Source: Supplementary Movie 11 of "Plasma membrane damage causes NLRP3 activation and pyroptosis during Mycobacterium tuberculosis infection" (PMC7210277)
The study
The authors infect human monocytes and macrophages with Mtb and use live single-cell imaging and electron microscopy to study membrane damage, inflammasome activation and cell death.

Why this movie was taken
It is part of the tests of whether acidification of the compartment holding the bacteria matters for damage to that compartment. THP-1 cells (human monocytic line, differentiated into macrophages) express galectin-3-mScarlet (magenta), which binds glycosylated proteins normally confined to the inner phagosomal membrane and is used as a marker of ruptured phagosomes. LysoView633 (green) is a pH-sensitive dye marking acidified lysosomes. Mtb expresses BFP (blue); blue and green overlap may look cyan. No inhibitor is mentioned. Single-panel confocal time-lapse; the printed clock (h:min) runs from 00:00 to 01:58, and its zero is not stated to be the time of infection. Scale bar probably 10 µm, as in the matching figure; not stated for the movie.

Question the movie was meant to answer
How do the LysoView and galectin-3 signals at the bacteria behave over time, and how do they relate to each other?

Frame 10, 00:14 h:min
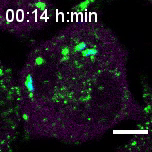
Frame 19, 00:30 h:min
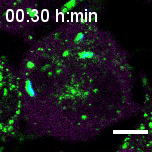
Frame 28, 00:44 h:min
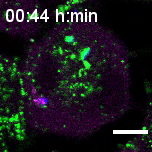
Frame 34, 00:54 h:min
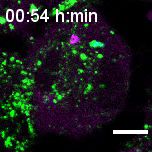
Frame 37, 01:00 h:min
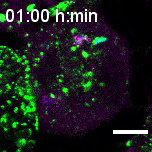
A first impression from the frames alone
Fully acidic phagosomes fail in one abrupt step, with no gradual acid loss beforehand. LysoView fills both compartments until the last frame before galectin-3 arrives, then falls to near the surrounding level within one two-minute step. Other phagosomes and lysosomes in the same cell stay bright. The failure looks switch-like: a large breach arising from a well-acidified, apparently sealed lumen. Small leaks that pumping compensates would be hidden if LysoView is saturated. The pairing of the signals is expected. The lack of a visible warning phase, and rupture from strongly acidic compartments, are the notable parts.

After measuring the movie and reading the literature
Two acidic tuberculosis compartments break within two minutes
In one cell, two of two acid-filled compartments that broke lost their acid dye and gained the damage marker within one two-minute frame, with no clear fading beforehand; the paper already plots this for one of them.

What cannot be tested comes first. The movie shows one plane every 2 min with a clipped, non-ratiometric dye, so it cannot show that a phagosome was sealed before it broke, or that no small leak came first.

What is seen is clear. In one cell, two of two acidic phagosomes that became galectin-3-positive did so in one frame. The marginal one held LysoView at 178 (SD 9), read 170 last, then 16, as galectin-3 rose from 33 to 123. The outer one held 176 (SD 12), read 157 last, then 50, as galectin-3 rose from 32 to 108. No earlier galectin-3 spot was found, and other lysosomes stayed bright.

Several measurements weaken the stronger reading. The outer phagosome drifts downward before rupture (mean -2.2 SE, area -4.7 SE), probably through shape and a departing neighbour, but acid loss is not excluded. Between 15 and 36% of pixels are clipped, and a phantom shows that falls of 10-20% would be missed. My first focus control was poor: magenta adds blue, and blue minus red falls at both ruptures. Galectin-3 appearing in place still argues that the compartment was in the plane. The unruptured third phagosome dims by half and recovers, partly perhaps through focus.

The sister movie does not repeat the pairing. In Movie 12, one acidic phagosome falls from 196 to 41 in one frame with steady blue, but red rises only from 72 to 90 and later about 100. A strong galectin-3 event there, on a neutral phagosome, goes from 62 to 169. Dye returns partly for about 6 min. A weak galectin-3 rise cannot be excluded, and the cause is untested. So sudden dye loss alone does not prove a large breach.

I conclude that an abrupt breach within 2 min is the best reading of these two events, about 75%, and claim nothing wider.

The paper already shows it. Fig. 5a circles the outer phagosome of this movie and Fig. 5b plots its steady LysoView and one-step fall as galectin-3 appears. Fig. 5c and the text report escape from acidified and neutral phagosomes alike. What remains is a second example and the clipping test. Elsewhere, rapid acid-dye leak with recovery (PMC7710011) and LysoView loss before LC3 (PMC11731705) are published for Mtb in human macrophages, and Salmonella vacuoles show a gradual lipid warning before an abrupt galectin-8 step (PMC7416114). I score it low. The useful next step is to count acid losses with and without galectin-3 in unclipped, faster data.

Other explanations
1. Small slow pH rise hidden by clipping and a non-ratiometric dye: for, checks and the outer drift; against, the marginal phagosome is flat and Fig. 5b shows no trend. About 30%; a hidden fall of more than half, under 10%.
2. Small leaks repaired or compensated before rupture: untested. About 30%.
3. Focus or movement causing the green fall: for, blue minus red falls in both; against, galectin-3 appears in place in the same frame and green does not return with it. About 5% as the main cause; it may enlarge the step.
4. Colour coding suppressing green under magenta: against, green falls over the whole disc (24.8 to 3.0 and 16.8 to 5.2 thousand units) and in Movie 12 falls without strong magenta. Under 2%.
5. Bleaching: against, one compartment falls while neighbours persist. Under 2%.

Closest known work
Nearest is the source, PMC7210277 (opened in passages and figures): plots one of the two events. Left as new: the second event in the same cell, and the clipping test.
PMC7710011 (opened in passages): rapid LysoTracker leak from Mtb phagosomes in iPSC-derived human macrophages, sometimes with recovery, 5-min frames. Same: abrupt loss. Differs: no galectin marker in that experiment.
PMC11731705 (opened in passages): same dye in THP-1; acidic Mtb vacuoles lose LysoView right before LC3 arrives and may reacidify. Differs: live LC3, Gal-3 in fixed cells.
PMC7416114 (opened in passages): Salmonella vacuoles gain galectin-8 abruptly after gradual sphingomyelin exposure (28 min on average; Shigella, 4 min). Same: abrupt galectin step. Differs: bacteria, galectin, and a warning phase that LysoView would not report.
PMC4450080 and PMC13712727 (abstracts only): acidification and cytosolic access; repairable versus catastrophic damage.

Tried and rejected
Outer-phagosome drift as a warning phase: not supported, since mask area shrinks with it and a neighbour had been in the disc, but not excluded. Early galectin-3 foci: none above the 49-69 red maximum. Raw blue as a focus control: withdrawn, because magenta adds blue and blue minus red falls. Movie 12 after about 0:50: tracking enters crowded lysosomes, not used. Movies 10 and 14: no pH dye.

